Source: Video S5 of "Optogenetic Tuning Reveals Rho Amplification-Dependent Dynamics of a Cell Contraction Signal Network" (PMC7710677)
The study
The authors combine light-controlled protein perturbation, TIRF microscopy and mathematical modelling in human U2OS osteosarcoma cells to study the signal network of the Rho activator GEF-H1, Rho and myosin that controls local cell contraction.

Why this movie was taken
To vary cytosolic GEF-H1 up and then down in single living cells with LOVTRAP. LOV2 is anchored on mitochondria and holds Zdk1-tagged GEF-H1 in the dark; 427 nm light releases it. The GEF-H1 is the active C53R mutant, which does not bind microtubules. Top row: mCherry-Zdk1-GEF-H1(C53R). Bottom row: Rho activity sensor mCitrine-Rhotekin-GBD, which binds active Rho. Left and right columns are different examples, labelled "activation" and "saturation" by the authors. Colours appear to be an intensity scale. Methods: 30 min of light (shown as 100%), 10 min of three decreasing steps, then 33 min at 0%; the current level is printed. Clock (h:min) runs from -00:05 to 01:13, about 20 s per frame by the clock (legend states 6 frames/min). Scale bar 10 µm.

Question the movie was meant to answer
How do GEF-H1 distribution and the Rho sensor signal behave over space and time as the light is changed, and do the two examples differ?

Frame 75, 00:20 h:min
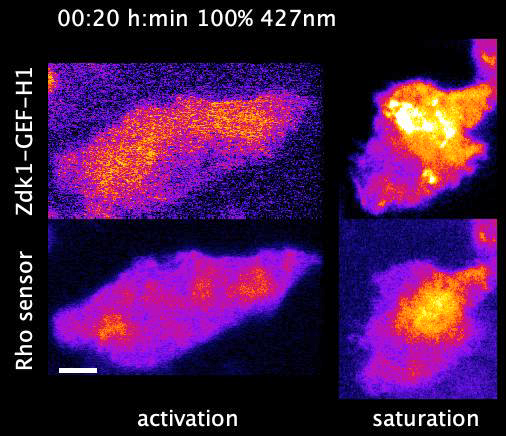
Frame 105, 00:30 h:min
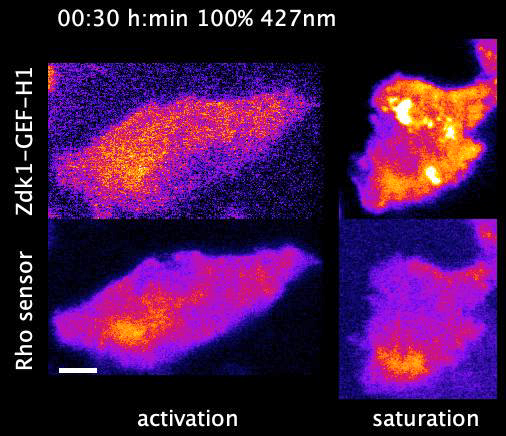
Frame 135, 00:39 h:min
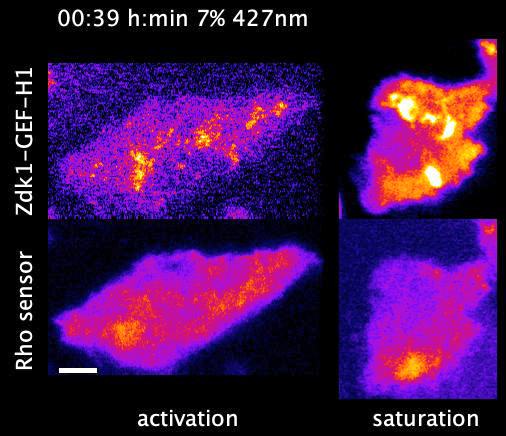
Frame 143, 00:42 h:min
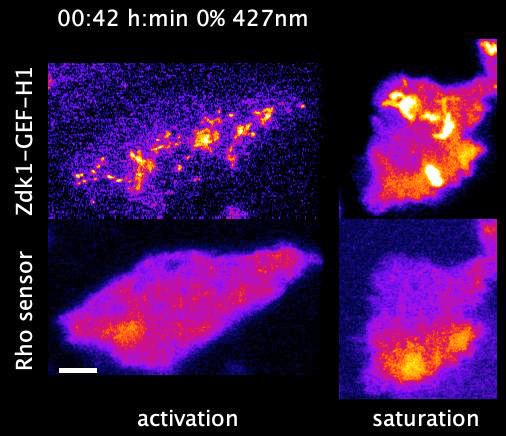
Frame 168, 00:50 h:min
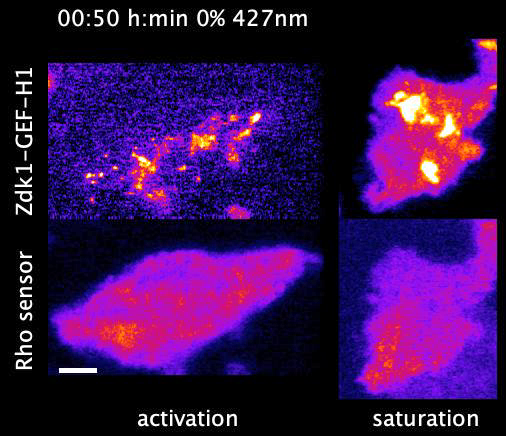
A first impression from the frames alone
A region rich in free GEF-H1 stops firing Rho for about half an hour, then refires only after recapture. Seen: the centre pulses at about 0, 6, 11 and 20 min. It is then silent from about 21 to 52 min, while the end opposite the arm keeps firing and diffuse GEF-H1 stays high. Strong central pulses return at 53-55 and 60 min in the dark. Inference: too much activator may push this region into a stable inhibited or refractory state, so the response to GEF-H1 would be bell-shaped. Slow inhibition, 427 nm stress, or the competing active pole could also silence it. Recovery lags light-off by about 12 min, so free GEF-H1 alone does not set it.

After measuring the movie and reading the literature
Excess Rho activator silences pulses: already in paper
In one cell, after light released extra Rho activator, the middle stopped making bursts of Rho activity for 33 minutes and restarted about 13 minutes after the light went off; the authors already plot this as "reversible saturation", but their plot leaves out that the other end of the cell kept firing.

What caused the silence cannot be tested here: there is no light-only control, no dark-only cell and no myosin image of this experiment. What follows is one episode in one cell.

Light frees active GEF-H1 from mitochondria while a sensor reports active Rho. The first reader saw the middle of the right-hand cell stop pulsing for half an hour and restart in the dark. That is correct. The centre pulses until 20.3 min and not again until 53.3 min. All 9 shifted boxes give 32-34 min. The lower end makes five pulses meanwhile, so focus or display is not the cause.

The paper already shows this. Supplemental Figure 4C,D plots the same cell, flipped, with the same silence and return, as reversible saturation. Over the authors' 16 cells, high expressers on average lose fluctuation on release and regain it on recovery, and low expressers do the reverse. The bell-shaped response is the paper's central prediction. In this cell, between-pulse GEF-H1 beside the centre rises from 117 to 141 while it still pulses and stands at 150 when silent.

The lag is ordinary too. GEF-H1 falls to 111 by 43 min and pulses resume at 53 at the same level. The authors' equations, run with their constants read as k/Km, reproduce their period and upper limit and need 7-12 min after a step down before the first full pulse. That slow myosin relaxation causes it is my inference.

Several measurements do not fit neatly. The silent centre is at trough-level Rho, whereas the model's saturated state lies near half of peak and the Video S4 cell ends with high Rho. Over 81 tiles, GEF-H1 does not separate silent from firing areas, and a GEF-poor patch is also silent. The firing end reads 108-137 at its troughs, somewhat below 150, so a local level difference remains possible. The partly visible neighbour pauses for 27 min, mostly in the dark, which keeps a chance pause alive.

Competition between zones is a rival: 8-min activity is anticorrelated (-0.65), but this rests on one episode. Frame by frame there is no significant relation, and the zones rise together before light and after 53 min.

Commitment: reversible saturation about 60%, zone competition 18%, chance pause or light stress 13%. What remains beyond the paper is a footnote: in this cell saturation was regional. The next check is to map silent and firing zones across the authors' 16 cells, with myosin imaged.

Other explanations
1. Competing active zone (about 0.18). For: 8-min duty in centre and lower end is anticorrelated (-0.65, circular-shift p=0.005), and a lower-end burst ends near 49 min shortly before the centre restarts. Against: that correlation rests mainly on one episode; frame by frame it is -0.20, p=0.15, and the zones are positively correlated before light (0.69) and after 53 min (0.40).
2. Chance pause or 427 nm stress (about 0.13). For: one episode, no light-only control, and the neighbour's 27.3 min gap lies mostly in the dark. Against: the authors' low and high expressers respond oppositely to the same light, and the left cell gains fluctuation in light (SD 3.2 to 13-25) and loses it in the dark (3.6-4.1).
3. Excess GEF masking active Rho through its PH domain (about 0.07). For: shown for PDZ-RhoGEF; the GEF-H1 PH domain binds active Rho. Against: Video S4 has high Rho at high GEF, and a GEF-poor patch is silent too.
4. Focus, bleaching or display artefact (under 0.02). Against: other regions pulse in the same frames, pulses return, and the published trace in the authors' own intensity units agrees.

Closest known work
PMC7710677 (opened, source; nearest): same cell, same silence and return, same bell-shaped reading. Left as new: only that the silence was regional, at trough-level Rho, in one cell.
PMC12113259 (opened passages): high basal PDZ-RhoGEF lowers the RhoA sensor through its PH domain and switches retraction to protrusion. Same: too much RhoGEF gives an opposite outcome. Differs: other GEF, membrane recruitment, no pulse silencing.
PMC11966648 (opened passages): theory of this network; stable again at high GEF, with bistable regions. Differs: no experiment.
PMC5916526 (opened passages): competition between Rho-GTPase clusters slows near saturation. Differs: polarity models, no pulses.
PMC11378911, PMC4905281 (not opened; search results only): excitable Rho dynamics.

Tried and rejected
Artefact: rejected.
"GEF-rich region silent, GEF-poor region firing" as a rule: not supported over 81 tiles.
My own earlier claim that the firing end has equal or higher GEF-H1: withdrawn. At Rho troughs it is somewhat lower than the diffuse silent region.
Frame-by-frame reciprocity of centre and lower end: not significant.
"The lag needs an extra factor": not needed.
First ODE run with constants taken literally failed numerically, and its step-down part gave no usable peaks; redone with a fixed-step solver.
PH masking: kept only as a weak rival.

